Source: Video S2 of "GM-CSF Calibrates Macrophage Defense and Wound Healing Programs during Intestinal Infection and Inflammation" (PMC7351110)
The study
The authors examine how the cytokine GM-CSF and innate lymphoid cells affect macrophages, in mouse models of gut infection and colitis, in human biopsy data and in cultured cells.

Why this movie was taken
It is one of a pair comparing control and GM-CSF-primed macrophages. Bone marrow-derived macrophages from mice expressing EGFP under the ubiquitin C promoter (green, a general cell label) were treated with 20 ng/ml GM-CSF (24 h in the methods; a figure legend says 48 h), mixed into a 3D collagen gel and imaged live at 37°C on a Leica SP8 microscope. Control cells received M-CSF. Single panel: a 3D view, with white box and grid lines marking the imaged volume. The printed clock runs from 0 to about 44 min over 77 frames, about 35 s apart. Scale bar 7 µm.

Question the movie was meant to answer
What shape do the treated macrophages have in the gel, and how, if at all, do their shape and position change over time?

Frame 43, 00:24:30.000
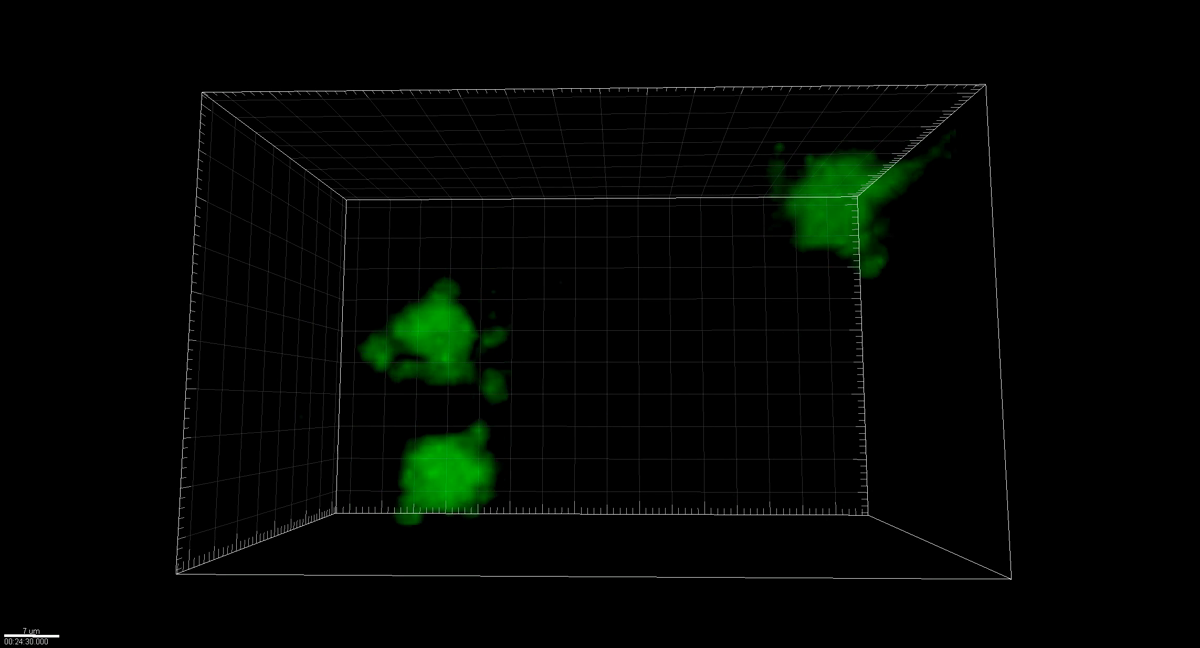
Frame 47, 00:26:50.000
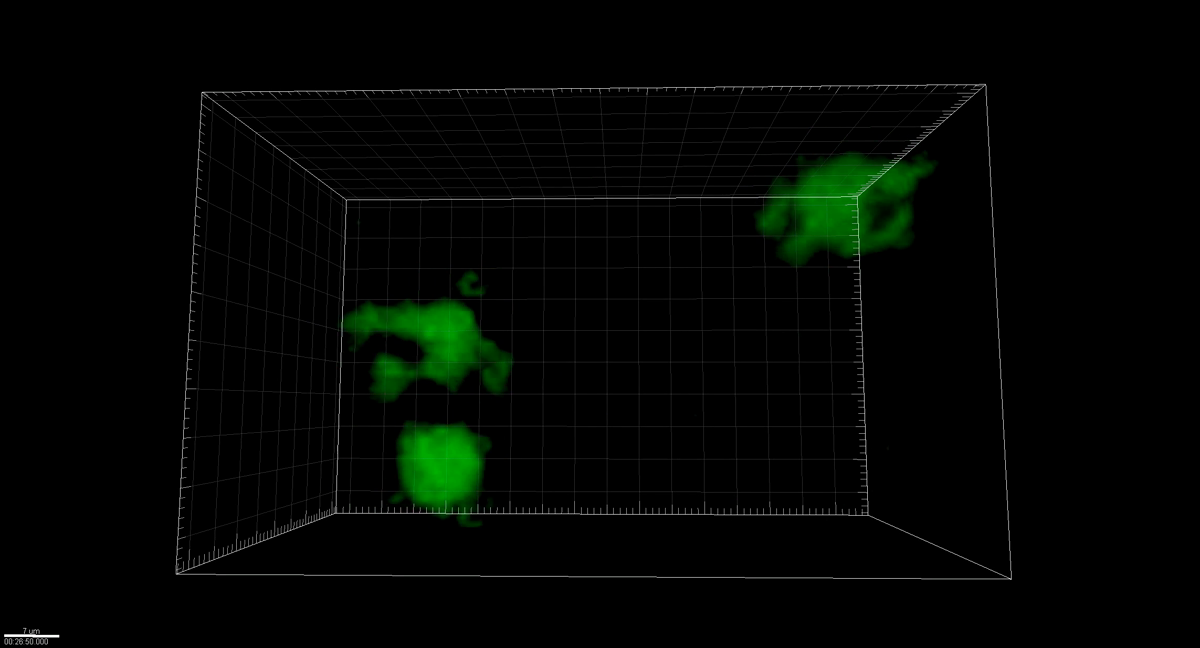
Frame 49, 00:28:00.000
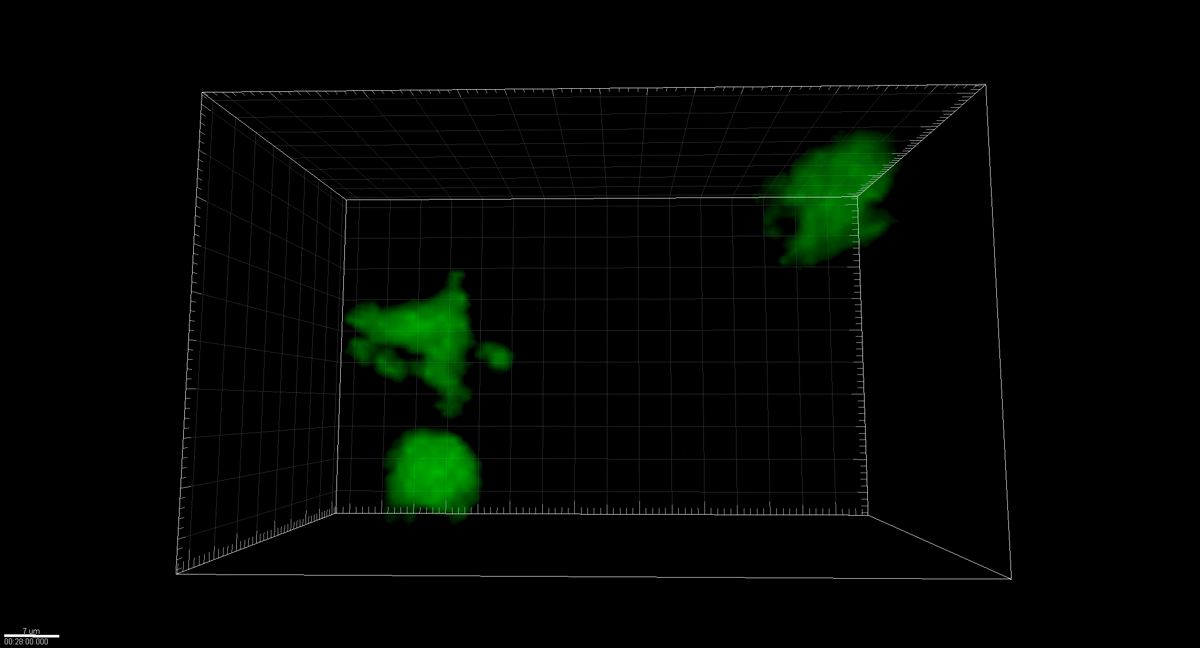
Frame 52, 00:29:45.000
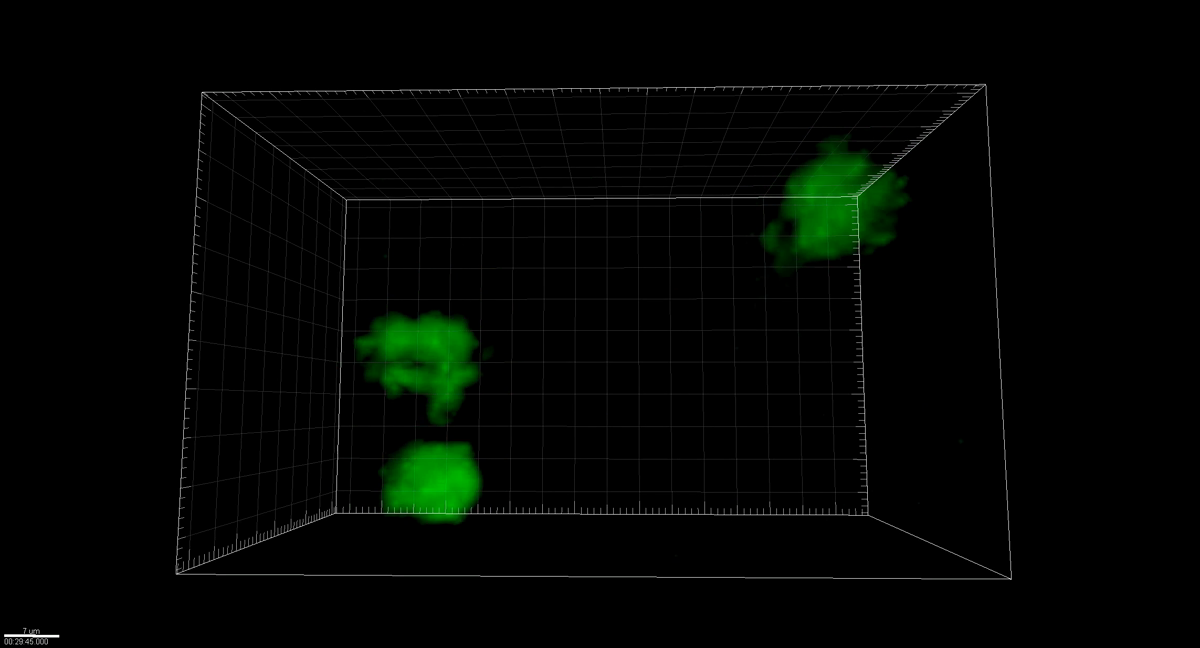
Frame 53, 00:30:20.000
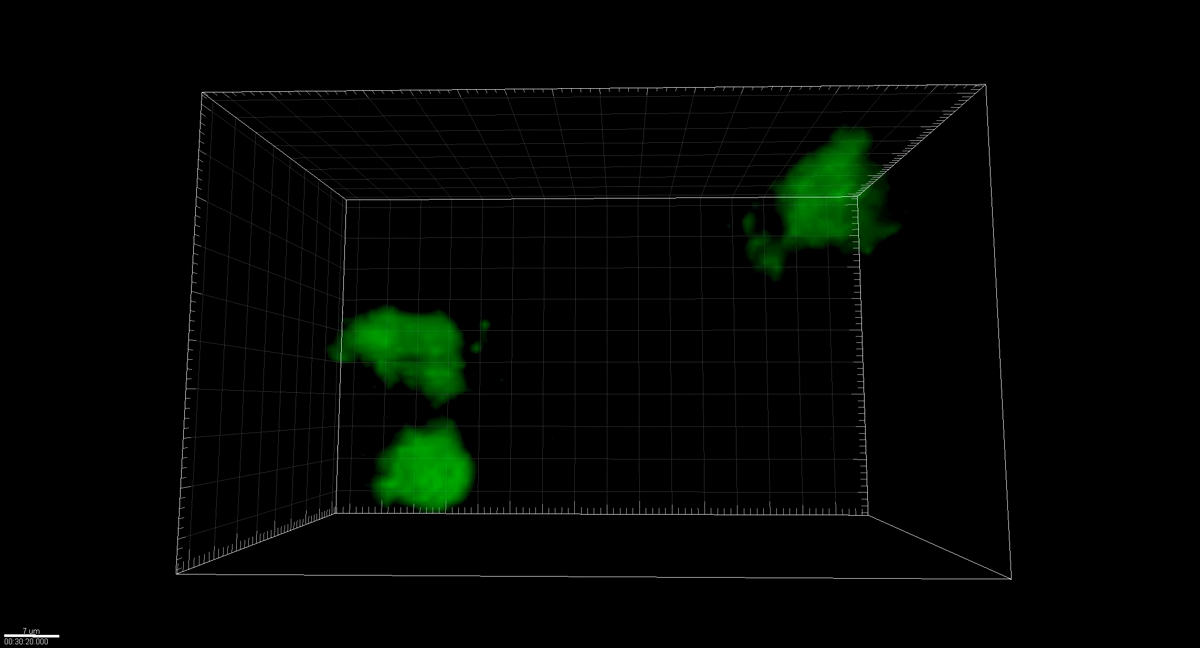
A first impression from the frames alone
A dark cleft keeps reappearing at nearly the same place while the arms around it are rebuilt. Seen: a dark slot lies between two side arms in frames 43-52, is partly filled in frame 53, and returns as a thin line or slit in frames 55, 59, 61 and 63. That covers about 11 minutes, and by eye its position changes little compared with the arms around it. In frames 59-63 two blunt arms flank it like jaws. The notes treat these spaces as separate, short-lived ruffles. Inference: the cell may be repeatedly straddling a fixed obstacle such as an unlabelled collagen bundle, or forming a cup that never closes. Known: macrophages in other 3D matrices can wrap around and grip fibres. Random arms that happen to leave a gap are the main alternative, and the gap is not equally clear in every frame.

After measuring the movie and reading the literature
A gap between two macrophage arms keeps reopening
In one of three GM-CSF-treated macrophages a dark gap between two side arms stayed on the same flank for about 12 minutes, but it shifted with the cell and was no steadier than the arms beside it, so nothing in the movie shows that the cell was gripping a fixed object.

What would decide the obstacle idea cannot be run: collagen was not imaged, there is no gel fiducial and no raw 3D stack. The tests that could be run do not support a fixed obstacle, but do not exclude one.

The observation is half right. One of three GM-CSF-treated cells carries a dark cleft on its left flank from frame 43 to 64. A dip between an upper and a lower arm is measurable in 21 of 22 frames, although it shallows in frames 53-57. The claim that it is steadier than the arms fails: cleft SD 4.2 px, arms 5.2 and 4.1.

Is it a special place? The best pixel is an empty-but-flanked space in 86% of frames 43-63. That beats rotating blocks of frames to any angle. It does not clearly beat rotations of 20-30 degrees, which keep the cleft on its flank: 9-22% of trials reach it. So the gap stays on one flank, but no finer address is shown, and the window was picked after seeing it.

Is it fixed in the gel? Evidence is mixed. Against: the mid-line follows the cell (slope 0.43, bootstrap 0.26-0.63), its width ranges from 0.6 to 3.7 um, and EGFP covers the same spot in 32 of 77 frames, mostly before the episode. For: the slope is well below one, and occupancy is higher in the lab frame than in the cell frame, 0.86 against 0.67. Depth is hidden, and drift is uncertain because the other two cells disagree.

The likeliest reading, inferred, is a gap between neighbouring arms that are remodelled on the same flank. Against it, protruding EGFP is only mildly biased to that flank (0.34 against 0.25 expected). A non-closing cup remains possible from the jaw-like arms of frames 59-63, with no capture seen.

Control cells show no such cleft (three measured), and the detector still finds it when this cell is shrunk to control size. But the lower GM-CSF cell lacks it too, so nothing is shown about treatment.

The paper reports more projections and lower sphericity, and Fig 5B shows arms with indentations; the material read does not analyse gaps or collagen contact. The nearest opened paper describes rapidly remodelled curved protrusions of monocytes in collagen. What is left is a 12-minute single-cell example, of low interest.

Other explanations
(1) Fixed unlabelled obstacle or collagen bundle being straddled, about 17%. Deciding tests (collagen reflection or second-harmonic imaging, gel fiducial, 3D depth) cannot be run. For: occupancy 0.86 lab against 0.67 cell frame; scatter about 0.5 um; slope well below 1, and the lower cell's slope of 0.54 could reflect shared gel motion. Against: bootstrap slope excludes 0, arms are equally steady, width 0.6-3.7 um, EGFP over the locus in 20-39 of 77 frames depending on threshold and correction. Projection could place that EGFP in front or behind.
(2) Cup that does not close (macropinocytic or phagocytic), about 15%. For: jaw-like arms in 59-63. Against: no capture seen; the arms retract. A cup and two separate arms cannot be told apart in one view; needs a fluid-phase dye.
(3) Rendering, grid or drift artefact, about 5%. Against: raw green dips to background; grid line too weak. Drift cannot be fully removed because the other two cells disagree late.
The remaining few per cent is unassigned.

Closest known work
Nearest: PMC4848558 (opened): monocytes on planar surfaces and in loose collagen make curved planar protrusions that are rapidly remodelled, reoriented and resorbed. Same: changing sheets and arms of a myeloid cell, which would leave such gaps. Left as new: only the roughly 12-min recurrence of one gap on one flank of one GM-CSF-primed macrophage.
PMC5614560 (opened): rosette lamellar pseudopods of HL-60 cells, also in collagen; neutrophil-like cells.
PMC8355319 (opened): macrophage ruffles collide into macropinosomes, and with PI3K inhibited ones that look closed collapse back; no collagen gel.
PMC4589685 (opened): fibre alignment guides protrusions of HT-1080 cells in collagen; tumour cells, hours.
PMC6478854 (opened): mouse bone marrow macrophages sense collagen displacement through alpha2beta1; migration towards force.
PMC10497540 (abstract only): protrusions coil around fibres, as the fixed-fibre reading would need.
PMC12998087 (abstract only): macrophages bend long fibres to take them up.

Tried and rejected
Far cell occupancy 1.0 in frames 22-42 coincided with white box lines; masked, it fell to 0.33-0.38: an artefact, but it shows the map detects a truly fixed dark feature.
First null run gave no output; redone on crops.
Unrestricted rotation was too easy a null because it also scatters the flank; replaced by flank-limited rotations, which weaken the claim.
Lower arm on a fixed track: scatter 12.4 px lab, 12.3 drift-corrected, 11.6 relative to the cell; no preference.
Restricting clefts to a small box favoured lab stability by construction; without it SD was 7.4/17.2 px (y/x) lab against 6.1/11.6 cell frame in frames 43-63, while median deviations gave 3.9/4.7 lab against 4.1/7.6 cell frame: no consistent answer.
My first draft leaned on a persistently active flank; the sector measurement supports that only weakly, so its probability was lowered.

